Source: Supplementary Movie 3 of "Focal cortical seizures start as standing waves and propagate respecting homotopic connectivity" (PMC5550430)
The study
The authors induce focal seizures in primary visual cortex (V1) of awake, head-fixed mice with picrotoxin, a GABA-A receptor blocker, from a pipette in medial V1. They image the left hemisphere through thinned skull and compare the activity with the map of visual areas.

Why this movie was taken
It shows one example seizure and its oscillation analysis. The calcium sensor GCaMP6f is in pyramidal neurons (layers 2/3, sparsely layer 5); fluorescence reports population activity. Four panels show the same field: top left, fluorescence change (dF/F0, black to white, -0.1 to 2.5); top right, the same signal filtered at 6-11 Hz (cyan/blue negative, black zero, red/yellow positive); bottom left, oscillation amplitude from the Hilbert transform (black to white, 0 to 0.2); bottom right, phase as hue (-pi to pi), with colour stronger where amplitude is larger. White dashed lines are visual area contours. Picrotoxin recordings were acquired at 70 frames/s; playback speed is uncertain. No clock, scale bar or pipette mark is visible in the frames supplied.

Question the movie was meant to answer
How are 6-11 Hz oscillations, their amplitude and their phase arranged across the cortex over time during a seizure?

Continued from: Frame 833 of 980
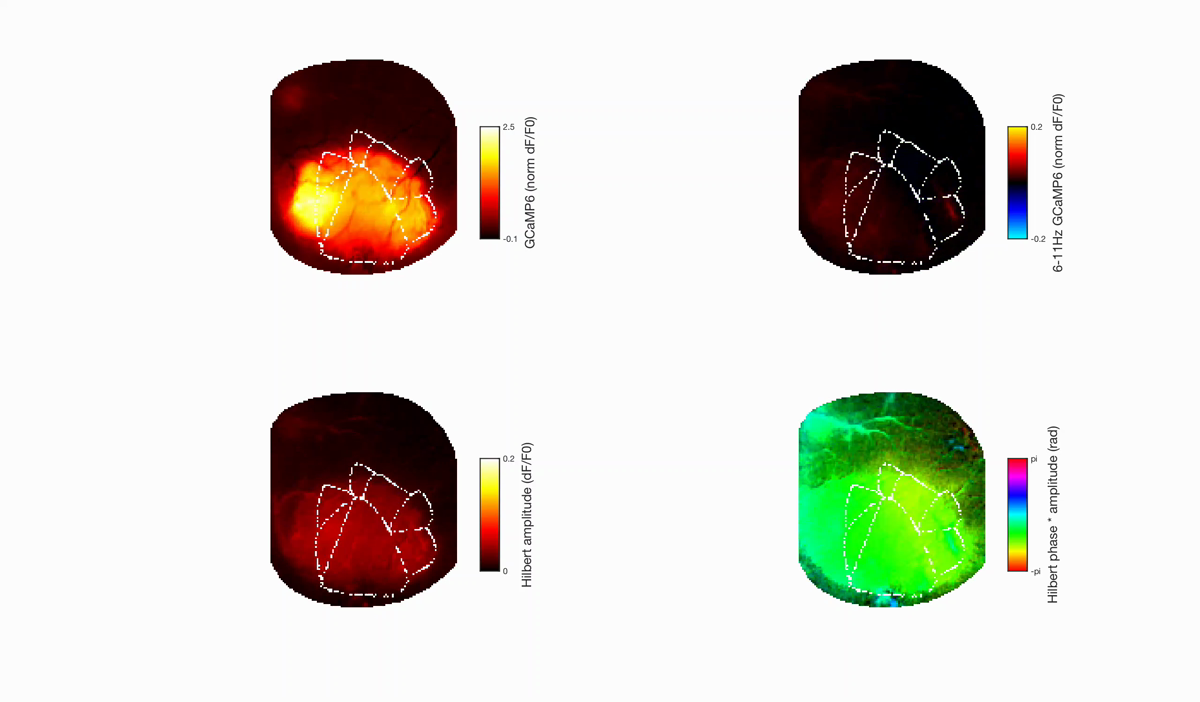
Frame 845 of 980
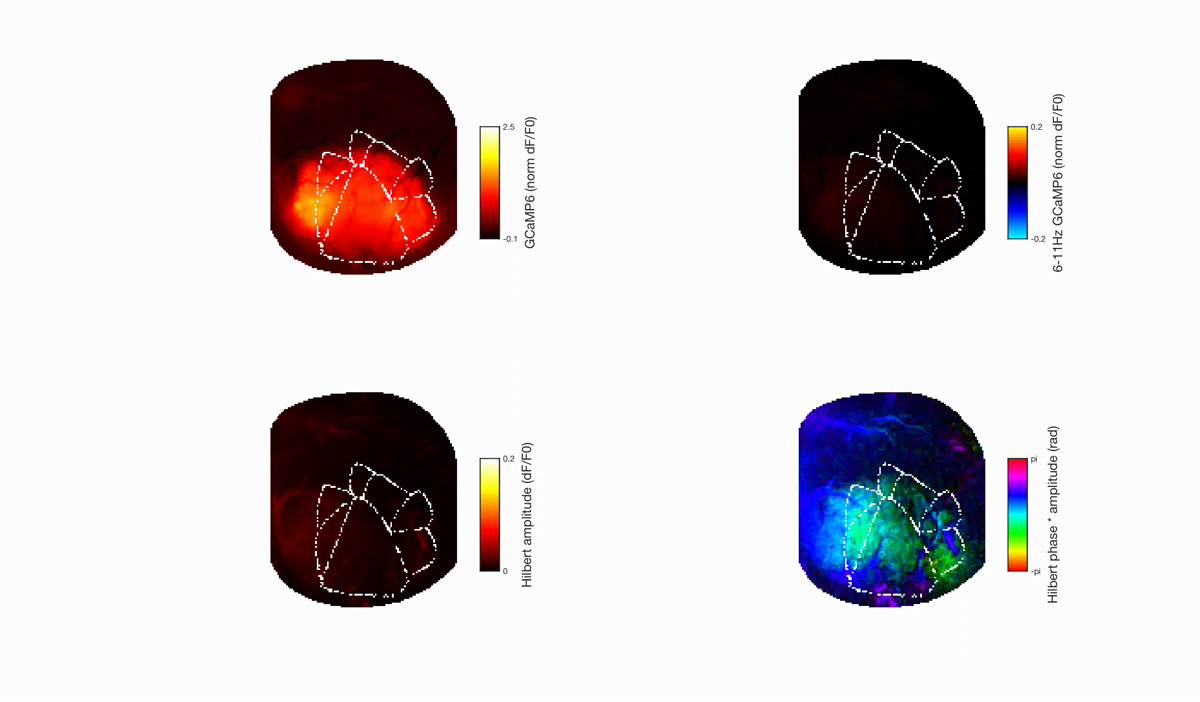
The seizure discharge subsides in V1 and both flanks together, and its 6-11 Hz rhythm all but disappears. Calcium falls at every step: V1 drops from a dF/F0 of about 1.5 to near 1.0 and the medial flank from about 2.1 to 1.4, still the brightest. The time constant, about 0.4 s at 70 frames/s, matches the pauses between bursts, so firing has probably nearly stopped and what remains is mostly calcium and sensor clearing. What differs is the duration. Each recent pause ended after 10-12 frames, whereas this fall has lasted about 20, or 0.29 s, without a restart. A near-simultaneous decline suggests that the areas lose mutual excitation together, probably through potassium currents and synaptic depression, since picrotoxin presumably still blocks GABA-A receptors. Re-ignition remains possible.

The medial flank stays slightly ahead of V1 as amplitude shrinks toward zero. Phase then breaks into patches with vessel-shaped traces, so filter ringing, blood or movement increasingly sets it, and I would read no travelling wave there.

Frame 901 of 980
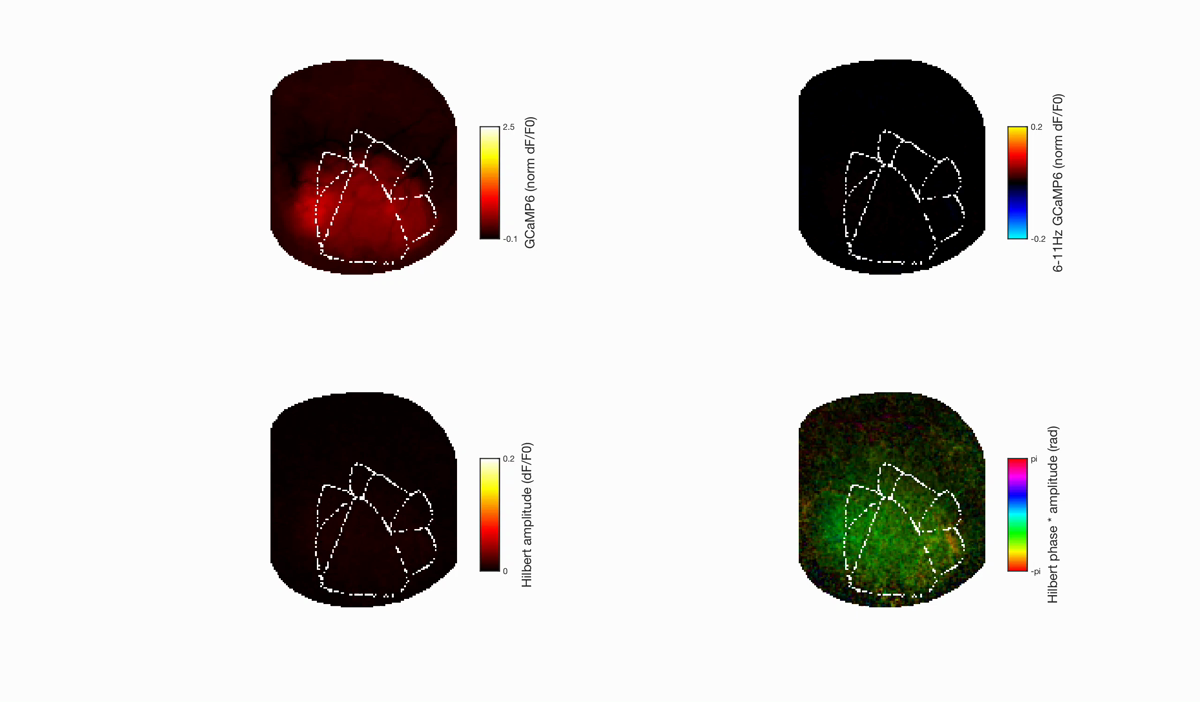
The seizure has probably ended: pyramidal neurons in V1 and both flanks show no new burst, and the calcium left from the discharge is clearing. V1 dF/F0 falls smoothly from about 1.0 to 0.36, while the medial side falls from about 1.4 to 0.5-0.6 and remains slightly brightest. At 70 frames/s this takes 0.8 s, with a time constant near 0.8 s, about twice as slow as the fall before frame 845. Cells heavily loaded with calcium may need longer to pump it out, although sparse, unsynchronized firing could also prolong the tail.

The 6-11 Hz rhythm is essentially absent, with no re-ignition while picrotoxin is presumably still present. Residual phase follows branching vessels, even in cortex outside the seizure, then becomes faint and fairly uniform across the visual areas. Vessel pulsation or movement probably drives it; an awake mouse's heartbeat can reach the upper part of this band. Phase therefore no longer reports coupling between areas.

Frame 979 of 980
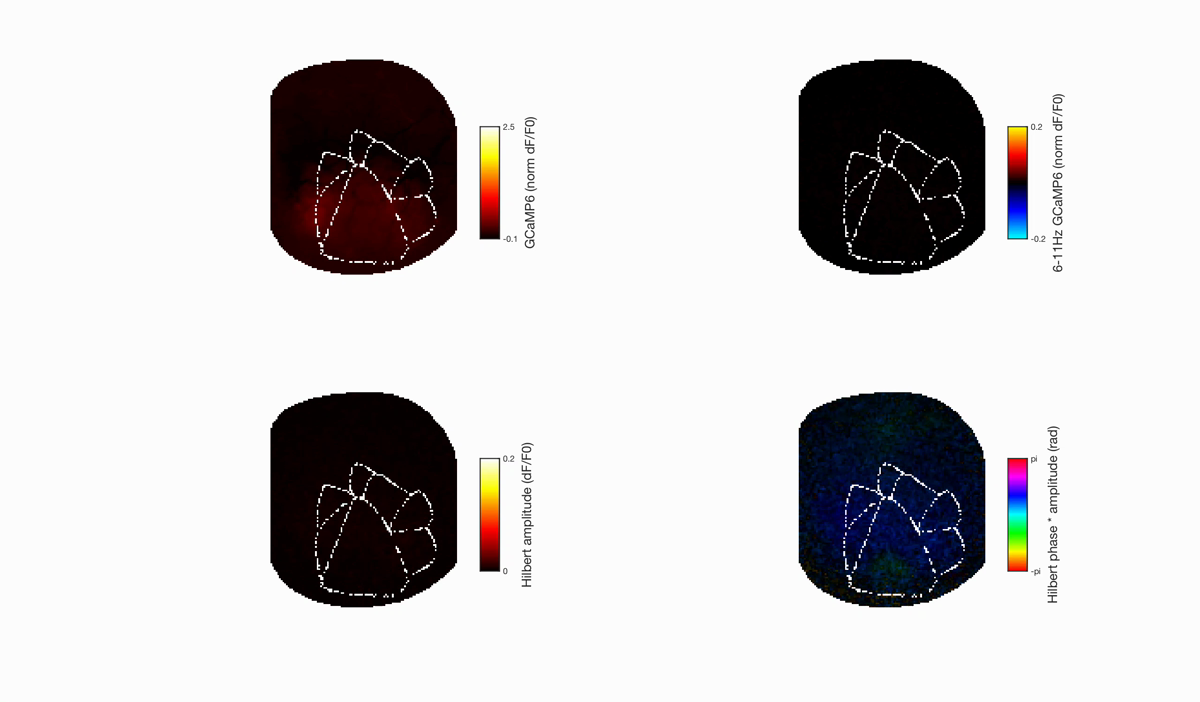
Pyramidal neurons across V1 and both flanks have now stopped seizing and are returning toward baseline. V1 dF/F0 falls smoothly from about 0.36 to below 0.1, with the medial flank slightly brighter, near 0.15-0.2, and no burst interrupts the fall. At 70 frames/s this takes about 1.1 s and continues at much the same rate as before, fitting slow calcium clearance from heavily loaded cells. Potassium currents and depleted synapses probably hold off re-ignition, although blood absorbing more light after the seizure could exaggerate the fall, and fluorescence cannot show whether normal firing has returned.

Oscillation amplitude stays almost zero, yet phase becomes nearly uniform across the whole window, including cortex the seizure never visibly invaded. A shared source such as heartbeat or movement probably drives it. Genuine weak cortical synchrony is possible but less likely. The final small phase difference in posterior V1 is too weak, and too close to the recording's end, to mark the focus.

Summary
V1 pyramidal neurons excite each other locally and drive higher visual areas through long-range axons; picrotoxin removes the fast inhibition that normally contains this. Times assume consecutive frames at 70 frames/s. The first discharge appears at about 1 s (frame 71), almost simultaneously in mid-to-posterior V1 and, more weakly, in LM, a lateral area. Bursts at about 8 Hz then build calcium in steps (frames 91-183), with moments when calcium holds without lulls (around frames 165 and 202). From about 3.2 to 9 s V1, LM and later the medial flank join a broad, strong rhythm that slows from 10 to below 9 Hz. After about 9.5 s the discharge breaks into bursts separated by pauses shared by every recruited region (frames 675, 695, 715, 745, 775, 807), at intervals growing from about 0.29 to 0.46 s. The fall from frame 827 is not followed by a restart, probably because potassium currents and synaptic depression win, and calcium nears baseline by 14 s.

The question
The movie answers this clearly for the pattern in this seizure, and only partly overall. The oscillation is strongest in V1 and adjoining visual areas, broadens with the seizure, shifts its maximum toward anterior V1 (frame 475), and is weak in anterior cortex except for a small far-anterior patch. At high amplitude phase is nearly uniform, with posterior V1 leading anterior V1 by about a tenth of a cycle or less, roughly 10 ms. At low amplitude phase breaks into local differences (frames 165, 189, 737, 787), but calcium often rises and falls together there, so these are not reliable evidence of separate rhythms. Amplitude does not simply follow calcium. Other seizures shown for this animal also start in posterior V1, supporting a focus there, but without a visible pipette or electrical recording the movie cannot establish the route of recruitment.

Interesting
Rhythm and activity separate early. Around frames 163-169 and 183-221 calcium stays high while the swings nearly vanish, even in areas far below sensor saturation. I am confident of this, but not whether firing becomes asynchronous or continuous. The drop at frame 737 is different: calcium still swings and the bursts fit the filter less well. Simultaneous local field potential and unit recordings would distinguish these.

The seizure ends through slowing bursts, and their starting site moves. After frame 715 posterior V1 restarts first; after frames 775 and 807 anterior V1 does, one or two frames ahead of LM and posterior V1. Slowing before the end is known from other seizures [PMC9377802]. Confidence in the pauses is high, in the shift moderate, since it rests on two bursts. Faster voltage imaging, or silencing anterior V1 late in seizures, could test it.

A compact far-anterior patch follows V1's rhythm and its pauses (frames 475-845), across cortex that changes much less. Mouse visual signals reach frontal motor cortex through anterior and medial visual areas [PMC10203190], so long-range recruitment is likely, though a shared subcortical drive could do the same. Tracing, silencing V1 or thalamus, and calcium-independent reflectance control could separate these.

